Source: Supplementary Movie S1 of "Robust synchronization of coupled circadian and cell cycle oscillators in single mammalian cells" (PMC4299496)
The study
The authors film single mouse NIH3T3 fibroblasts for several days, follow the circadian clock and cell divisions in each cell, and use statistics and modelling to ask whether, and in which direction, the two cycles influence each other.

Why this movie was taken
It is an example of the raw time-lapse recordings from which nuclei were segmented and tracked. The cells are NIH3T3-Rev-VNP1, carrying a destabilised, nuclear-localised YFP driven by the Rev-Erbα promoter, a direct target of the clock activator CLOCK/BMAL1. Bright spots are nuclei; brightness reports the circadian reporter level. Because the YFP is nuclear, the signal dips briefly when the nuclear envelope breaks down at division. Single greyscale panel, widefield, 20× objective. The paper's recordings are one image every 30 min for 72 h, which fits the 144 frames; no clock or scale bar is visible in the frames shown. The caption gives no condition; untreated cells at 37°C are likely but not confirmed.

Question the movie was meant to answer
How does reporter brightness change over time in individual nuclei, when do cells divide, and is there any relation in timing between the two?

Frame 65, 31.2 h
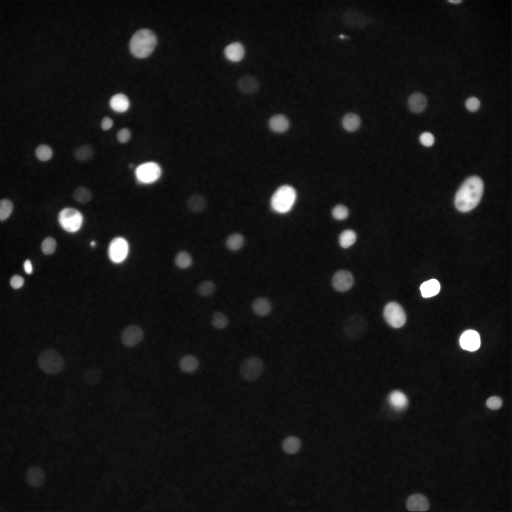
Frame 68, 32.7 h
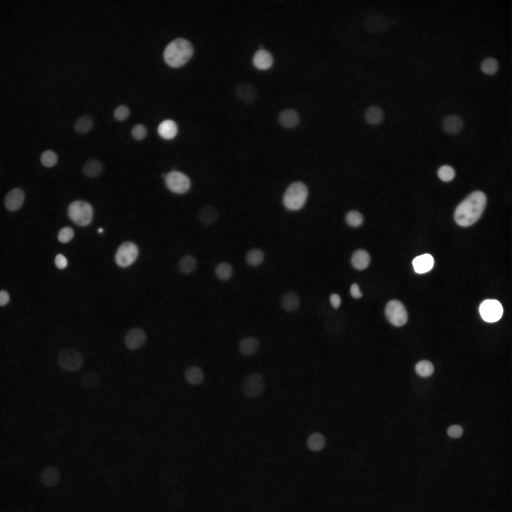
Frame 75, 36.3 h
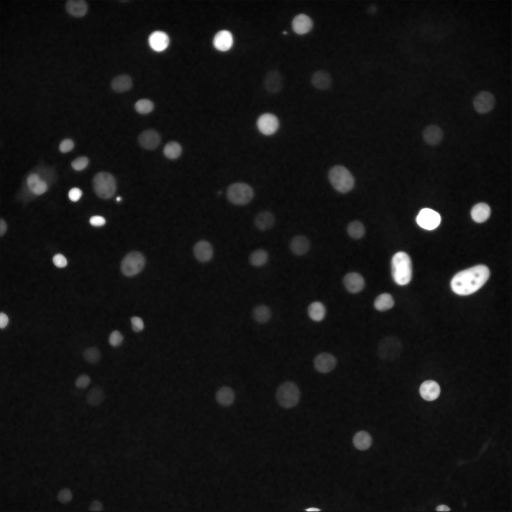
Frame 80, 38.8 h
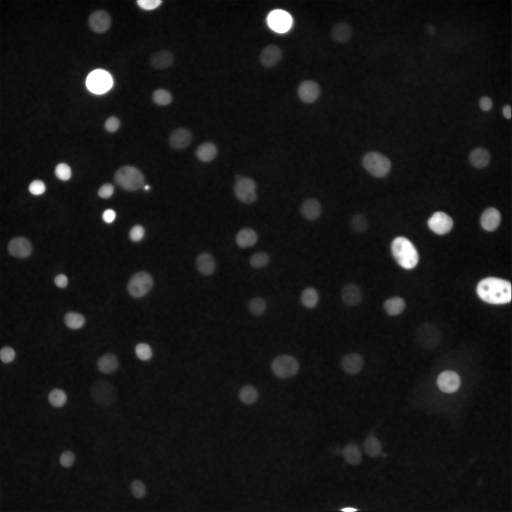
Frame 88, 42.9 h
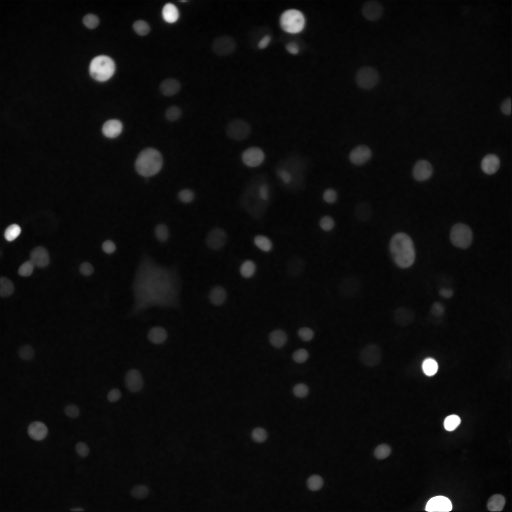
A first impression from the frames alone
Probable micronuclei stay brighter than their own dimming primary nucleus, as if they keep a separate reporter clock. In three cells a speck is brighter than the nucleus next to it. At 34.7-38.8 h the left-hand nucleus has faded to grey while its speck stays near saturation. At 54.6 h the upper-left nucleus is grey under a bright speck. Right of centre the speck is dim at 63.3-65.4 h, then exceeds its nucleus from 65.9 h. A shared display scale cannot make one body rise relative to the other in the same frame. Rapid nuclear decline of this destabilised YFP needs degradation, and in other work micronuclei often have defective transport and envelopes. A guess is that micronuclei import YFP but degrade or export it poorly, so they preserve an older, higher level. If so, a clock readout could be misassigned when a speck is segmented with, or as, a nucleus. Focus differences, compact shape or autofluorescent debris are alternatives.

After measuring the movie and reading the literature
Tiny side nuclei track their parent nucleus poorly
In 3 of 8 tiny bodies measured beside fibroblast nuclei, probably micronuclei, the fluorescent clock reporter became clearly brighter than in the parent nucleus for at least three frames, but others stayed dimmer, and two lost most of their signal or vanished within about an hour.

No test of DNA, lamin, focus or degradation can be run on this single-channel movie, and the paper has no other movie. What follows separates what is seen from what is guessed.

A micronucleus is a small envelope-bound body left outside the main nucleus, often after faulty chromosome segregation. The reporter is a short-lived, nuclear-targeted YFP, so any sealed, importing body should glow.

The specks are real. The left one goes from 0.64 of its nucleus at frame 66 to 2.25 at frame 76 as that nucleus fades. The right one starts at 0.22 and exceeds its nucleus from frame 133, reaching 1.55. The upper-left one exceeds in two frames only (1.07, 1.20). It sits on a daughter of the left-hand nucleus, so the three cases are two lineages.

Over all 8 specks measured, 3 clearly exceed an unsaturated nucleus, 1 marginally, 4 do not. Behaviour is mixed. Five start low and rise relative to the nucleus. Another (D0) overtakes its nucleus within about an hour of division, then dims over two hours while the nucleus stays saturated. Two specks on one nucleus differ. So these bodies follow the parent nucleus poorly, in either direction; they do not simply stay brighter.

Two losses were missed by the first reader. The left speck falls from 2.00 to 0.57 to 0.25 of its nucleus over frames 80-82, when other nuclei lose about 12% per frame and none more than 28%. The upper-left speck disappears between frames 111 and 112. Rupture would do this, but is inferred; reincorporation fits the second equally.

Display scaling cannot reorder bodies in one frame, and halos are only about two grey levels. Blur should dim small bodies, under an assumed blur width. Against my reading, image sharpness drifts somewhat, two specks are compact enough to be aggregates, and the lag of one speck behind its nucleus is confounded by frame brightness.

I judge micronuclei or pinched blebs with individually variable exchange most likely. The lasting excess suggests slower loss inside them, which is untested. No speck completes a cycle, so nothing shows a separate clock.

The paper does not discuss this. Supplementary Figure M1A shows such a speck and the mask joins it to its nucleus: one object, with unknown effect on the traces. Supplementary Figures M2-M3 were not opened. The nearest opened work uses nuclear GFP to mark micronuclear integrity; an excess of a short-lived reporter was not found in limited searches.

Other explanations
1. Focus or height, about 12% as main cause. For: widefield, round specks against flat nuclei, and frame edge sharpness does drift (0.645 to 0.511 over frames 76-82, 0.589 to 0.547 across 80-81). Against: A's fitted width stays 1.5-2.0 px over frames 60-80 while R goes from about 0.5 to above 2; two specks of one nucleus differ; blur lowers small bodies (peak kept 0.29-0.74 for an ASSUMED sigma of 1.2 px). No z-stack, so not excluded.

2. Debris, lysosome or YFP aggregate, about 15%. For: B and C1 are very compact (fit width about 1.1-1.5 px when bright), and an aggregate would resist degradation. Against: C1, D0 and E appear after division and gain signal; specks travel with nuclei for hours; A and B disappear quickly. Not excluded without DNA.

3. Display scaling or high-pass preprocessing, about 3%. A monotone scale cannot reverse order in one frame; halos around saturated nuclei are at most about 2 grey levels.

4. Separate circadian phase, under 3%: no cycle seen in any speck.

5. Reincorporation instead of rupture: plausible for B, which touches its nucleus; less likely for A, where a faint spot remains. Cannot be told apart for B.

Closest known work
Nearest opened paper: PMC8605325 (opened in passages). GFP-NLS marks intact against ruptured micronuclei; micronuclei have fewer pores and less lamin B1, depending on size; chromosome 18 micronuclei often have lower H3K27ac labelling than the nucleus. Same: nuclear-import reporter and loss on rupture. Differs: RPE-1, induced micronuclei, stable reporter. Left as possibly new: a short-lived (PEST-tagged) reporter exceeding the parent nucleus, seen here in 3 of 8 specks of unproven identity.
- PMC8080619 (opened in passages): review of defective pore assembly, import and frequent irreversible rupture. Predicts low import and loss, not excess.
- PMC6465242 (opened in passages): GFP-NLS present or absent in micronuclei; retention scored only.
- PMC6505630 (opened in passages): PtK1 micronuclei without the usual rupture, transport possibly partly impaired; micronuclear chromosomes can form new micronuclei at the next mitosis, as the A-B lineage might.
- PMC13761373 (abstract only): NLS-GFP movies of nuclear blebs, typically forming within 12 h after mitosis and rupturing.
- PMC3206950 (abstract only): micronuclei from interphase nuclear budding.
A recalled lead, altered proteasome function in micronuclei, was searched and not retrieved. It could make the proposed mechanism already known.

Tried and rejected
Rejected: three independent cells (A and B are one lineage); 'micronuclei stay brighter' as a rule (4 of 8 never clearly exceed; D0 dims under a bright nucleus); slow loading as a rule (D0 is fast); absolute brightness over time (frame-wide drift); my earlier statement that D0 fills in step with its nucleus, because its nucleus reads 203 to 144 while the speck reads 165 to 246 over frames 52-54.
Technical: the first tracker jumped between objects and was discarded. In a check, A frames 57-59 and C2 frames 134-138 mis-snapped and are unused, as are F frame 111 and E frame 143. A values after frame 82 are contaminated by the nuclear edge. One control script failed and was rerun. Fitted amplitudes above 255 are not data.

